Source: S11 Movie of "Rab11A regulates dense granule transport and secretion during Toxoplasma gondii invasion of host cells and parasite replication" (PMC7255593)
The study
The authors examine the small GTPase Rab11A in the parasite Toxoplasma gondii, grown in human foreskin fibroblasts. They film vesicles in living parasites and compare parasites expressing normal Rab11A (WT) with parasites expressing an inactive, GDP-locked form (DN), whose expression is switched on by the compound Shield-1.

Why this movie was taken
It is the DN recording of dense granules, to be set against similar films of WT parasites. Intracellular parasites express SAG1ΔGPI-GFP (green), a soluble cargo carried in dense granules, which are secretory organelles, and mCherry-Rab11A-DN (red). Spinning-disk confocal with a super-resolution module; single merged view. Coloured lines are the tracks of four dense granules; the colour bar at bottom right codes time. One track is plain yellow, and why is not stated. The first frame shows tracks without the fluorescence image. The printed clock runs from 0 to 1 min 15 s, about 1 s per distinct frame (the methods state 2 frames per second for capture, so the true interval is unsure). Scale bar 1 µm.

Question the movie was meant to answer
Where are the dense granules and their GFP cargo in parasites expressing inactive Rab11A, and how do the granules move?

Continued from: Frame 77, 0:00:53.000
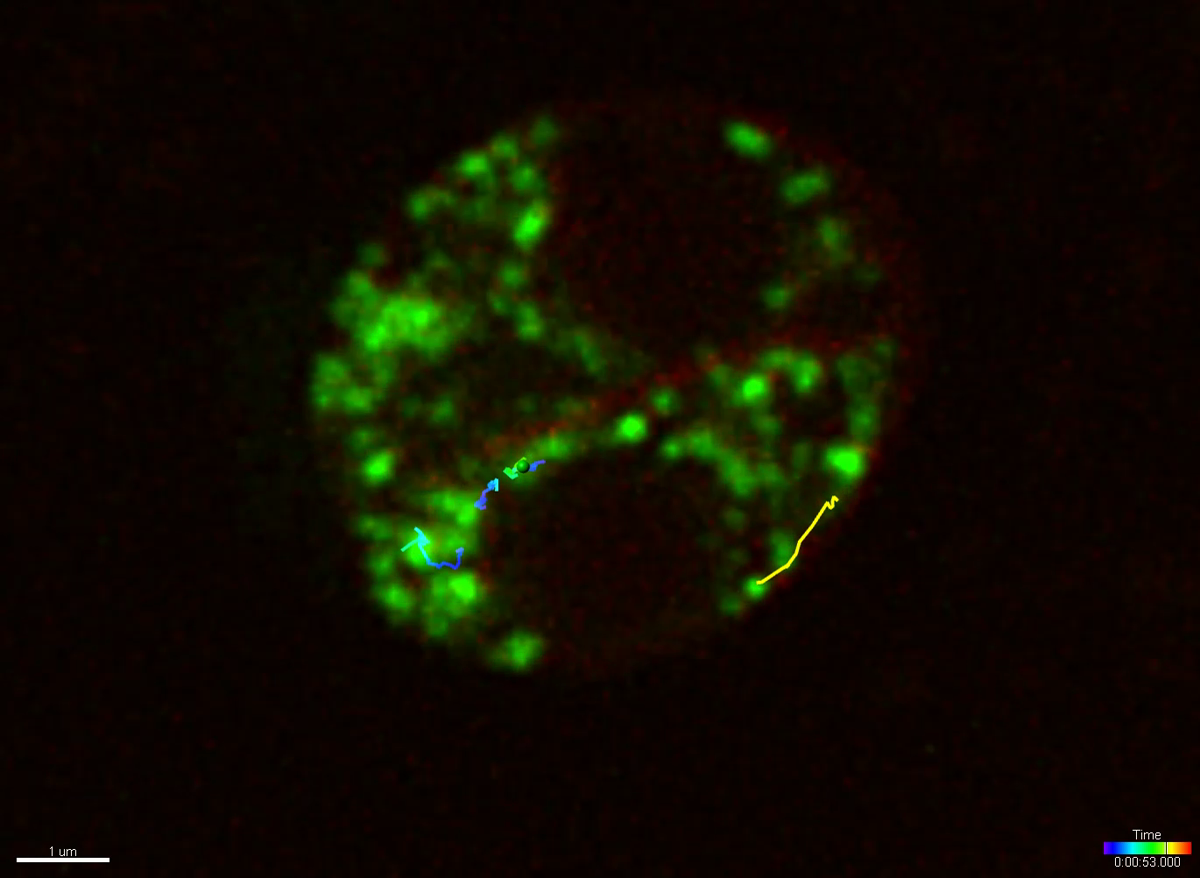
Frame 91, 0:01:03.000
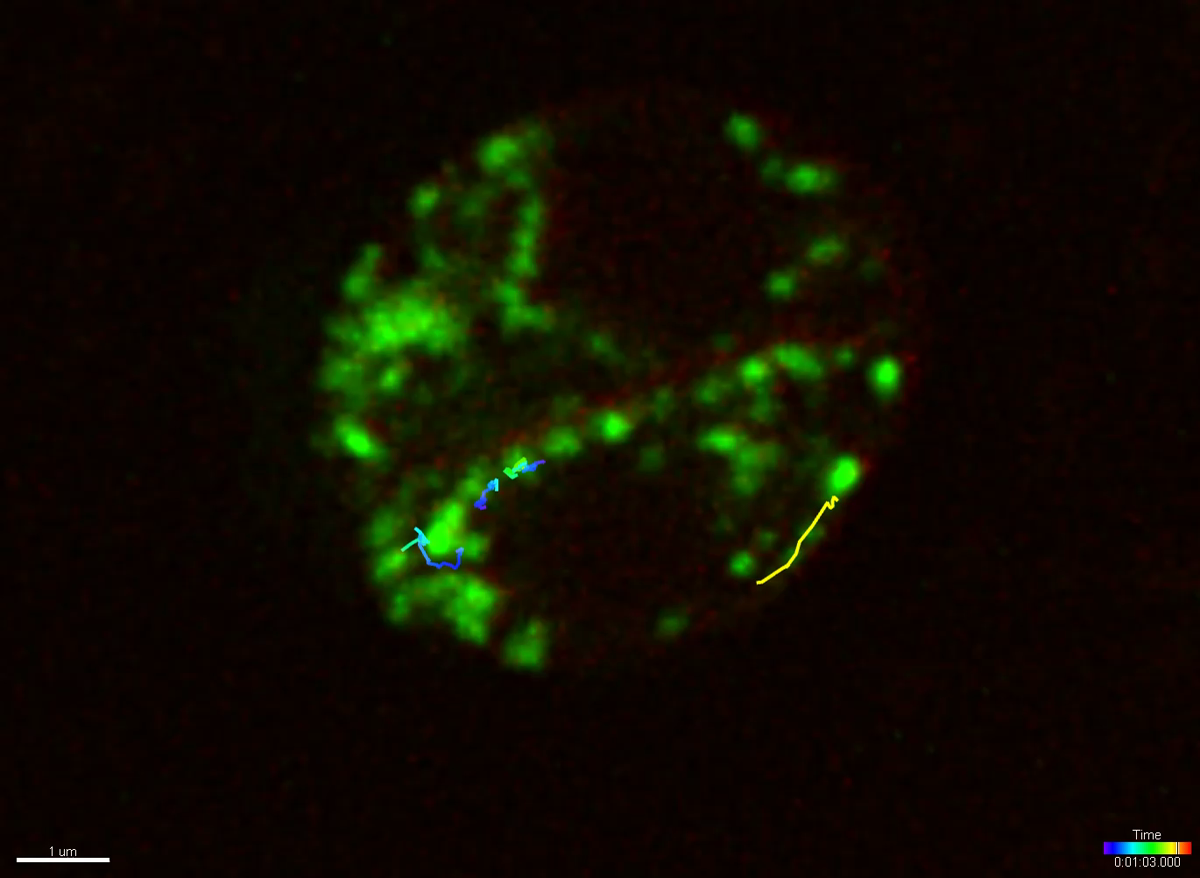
With Rab11A inactive, granules still make short moves along the nuclear edge and parasite periphery, but no long run or cargo release is visible. In the second parasite, separate granules draw into a chain beside the nucleus by 56 s that persists to 63 s, probably because they share a narrow cytoplasmic channel or an actin track. One of its peripheral granules also slides about 0.3 µm along the surface, mostly after 59 s.

In the tracked parasite, a row of granules briefly bridges the nuclear edge at 55-56 s, then opens again; one bright granule withdraws about 0.4 µm toward the vacuole-gap end between 57 and 63 s. The neighbouring bright granule drifts about 0.2 µm the other way, toward the interface granule.

The granule that had moved back along the peripheral path fades from view there by 57 s without any spread of GFP, so it probably left the focal plane. The granule at the path's far end shifts about 0.3 µm toward the nucleus. The interface granule's marker ends after 53 s, but GFP remains, so this does not indicate fusion. The presumed vacuole gap stays GFP-poor.

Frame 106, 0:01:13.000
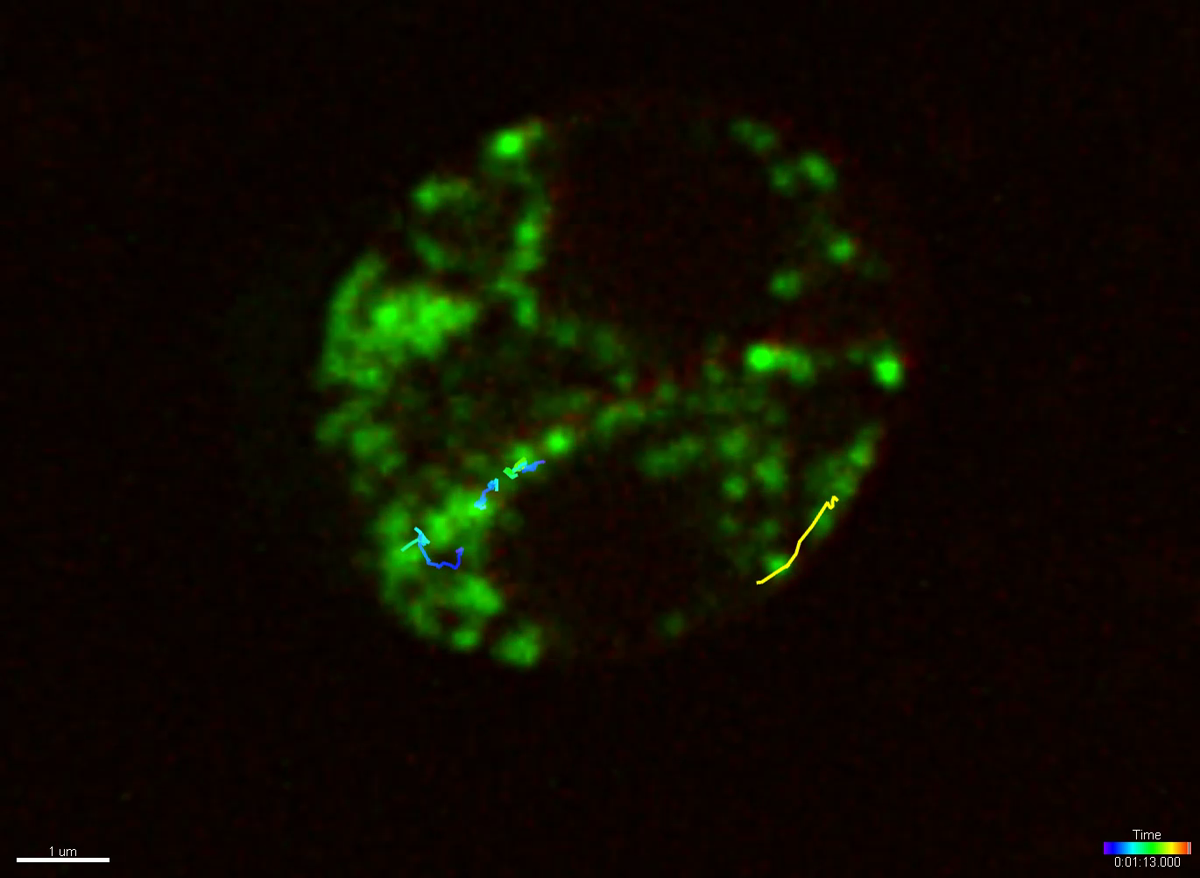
With Rab11A inactive, granules still move both along and toward the parasite surface. In the tracked parasite, the granule near the far end of the peripheral path reverses its earlier shift: from 63 to 73 s it moves about 0.4 µm back toward the surface, in steps with a brief retreat, about half of it between 68 and 70 s, and then stays beside the old path. This could be a short actin-based move, but reaching the periphery is not fusion.

The bright granule that had persisted at the nuclear edge gives way by 70 s to a dim streak along the interface, while its neighbour stays compact. The bright granule beside the start of the peripheral path also dims between 71 and 73 s, its GFP stretching along the surface. Both are the best candidates so far for cargo release, yet neither shows a spreading burst of GFP; moving granules or defocus fit as well.

The second parasite keeps its nuclear-edge chain and crowded end, and the presumed vacuole gap does not brighten, so most cargo remains inside granules.

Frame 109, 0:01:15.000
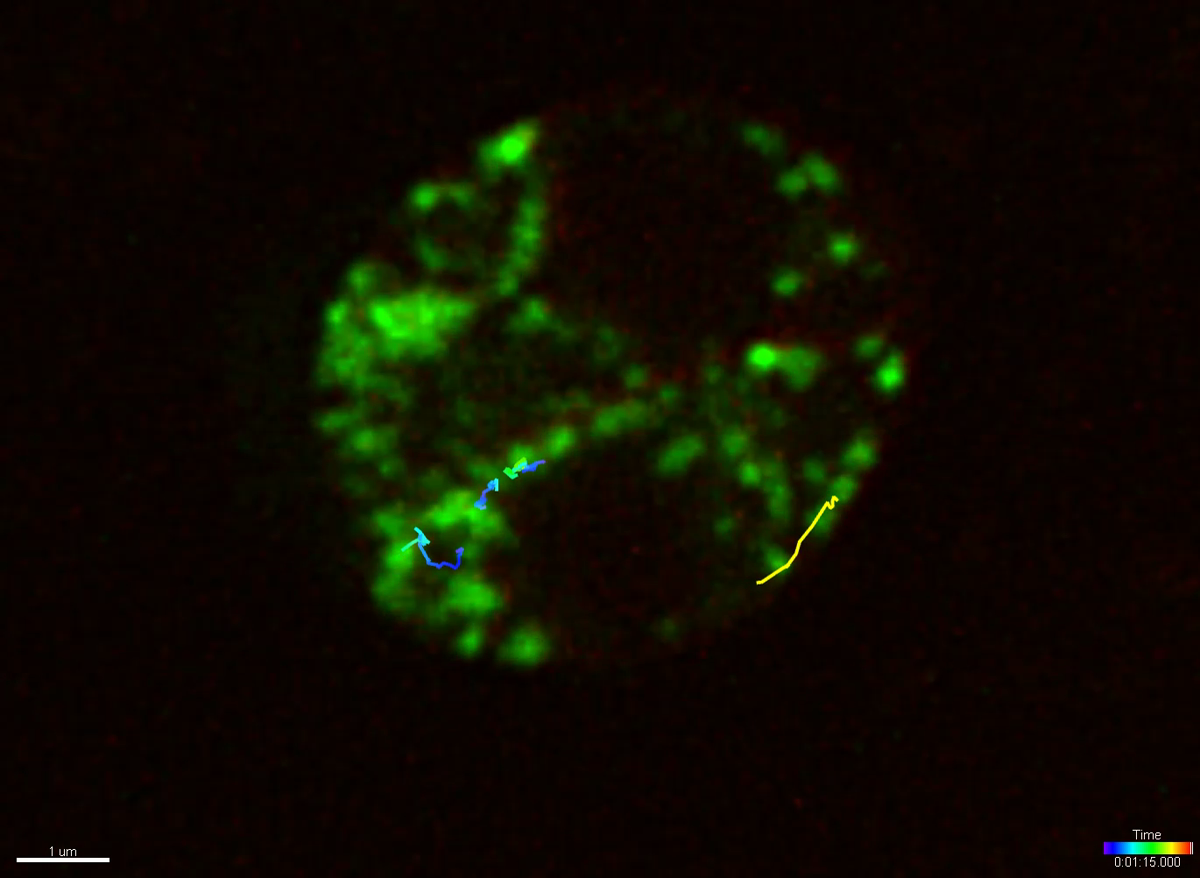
With Rab11A inactive, the granules keep their cargo to the end of the recording, and both release candidates I raised at 73 s are weakened. The GFP stretched along the surface beside the start of the peripheral path resolves into two compact spots by 75 s, and the dim interface streak again contains a distinct, elongated granule. These spots are dimmer than the granules they replace, but total GFP around each place falls by only about 10-20% after 70 s, not far beyond its earlier swings. Neighbouring granules separating or leaving focus explain this better than fusion, which should disperse soluble cargo, though saturated signal may hide some loss.

In the second parasite, the nuclear-edge chain breaks between 74 and 75 s as its end granule separates, so the chain was probably a temporary queue. Crowded granules in the tracked parasite open into an arch around a GFP-free space.

The presumed vacuole gap remains GFP-poor. Across 75 s, one long run and many short hops show that inactive Rab11A does not abolish motility, while the retained cargo is consistent with a defect in delivery or fusion. Showing that defect, or any loss of long runs, requires the WT films.

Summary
Toxoplasma packages soluble SAG1ΔGPI-GFP into dense granules, moves them to its surface and normally releases the cargo into the vacuole. Active Rab11A would recruit transport, tethering or fusion factors; the GDP-locked form should not. From 1 s, cargo filled discrete granules in two closely apposed parasites, crowded at one end and around the presumed nuclei. One peripheral granule ran about 1.2 µm away from the presumed vacuole gap between roughly 8 and 15 s, probably with the help of actin and myosin F. The other three tracked granules made short hops or stayed confined. Among untracked granules, one moved about 0.4 µm back along the peripheral route at 42-48 s, others formed temporary chains at 29-30 and 56-74 s, and one moved about 0.4 µm toward the surface in steps between 63 and 73 s. Two bright granules dimmed by 73 s, but without a spreading burst, and most GFP around them remained at 75 s.

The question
The movie answers this partly. With inactive Rab11A, granules and GFP cargo remain inside the parasites, around the nuclei, along the periphery and crowded at one end. The presumed vacuole gap stays GFP-poor throughout, at about 3% of the brightest granules; a similarly faint haze lies outside the crowded end. In the companion film of granules in parasites without the inactive form, GFP fills the vacuole space at roughly a quarter to a third of granule brightness. The contrast fits defective delivery or fusion, although display settings may differ and one pair of parasites is not a population. The granules still move: the run ending by 15 s shows directed transport, while the interface granule shows confinement. The companion film's chosen tracks, one directed and two confined, are a similar mix, so chosen tracks cannot show whether long runs are rarer. That needs all granules tracked in both.

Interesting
1. mCherry-Rab11A-DN marks the interface and parasite rim, though a GDP-locked Rab might be mainly cytosolic. It fades by bleaching, yet the interface stays about five times brighter than the presumed nuclei. In other work, another inactive Rab11A gathered between daughter cells that stayed fused along their sides (PMC2622761), so these parasites may have separated incompletely. Confidence is moderate, because doubled membranes could add signal. Test with membrane and inner-membrane-complex markers, electron microscopy and free mCherry.

2. Granules queue along the nuclear edge, clearly in the second parasite at 63 s, and use the peripheral route in both directions. They may share an actin track or a narrow channel. The chains are fairly certain, their cause is not. Test with an actin chromobody, actin depolymerisation or myosin F depletion, with volume imaging.

3. Granules surround GFP-free spaces, in the tracked parasite at 33 s and the second at 75 s. These could be organelles excluding granules, or chance packing. Confidence is low. Test with apicoplast, Golgi and rhoptry markers, or correlative electron microscopy, in WT and DN.

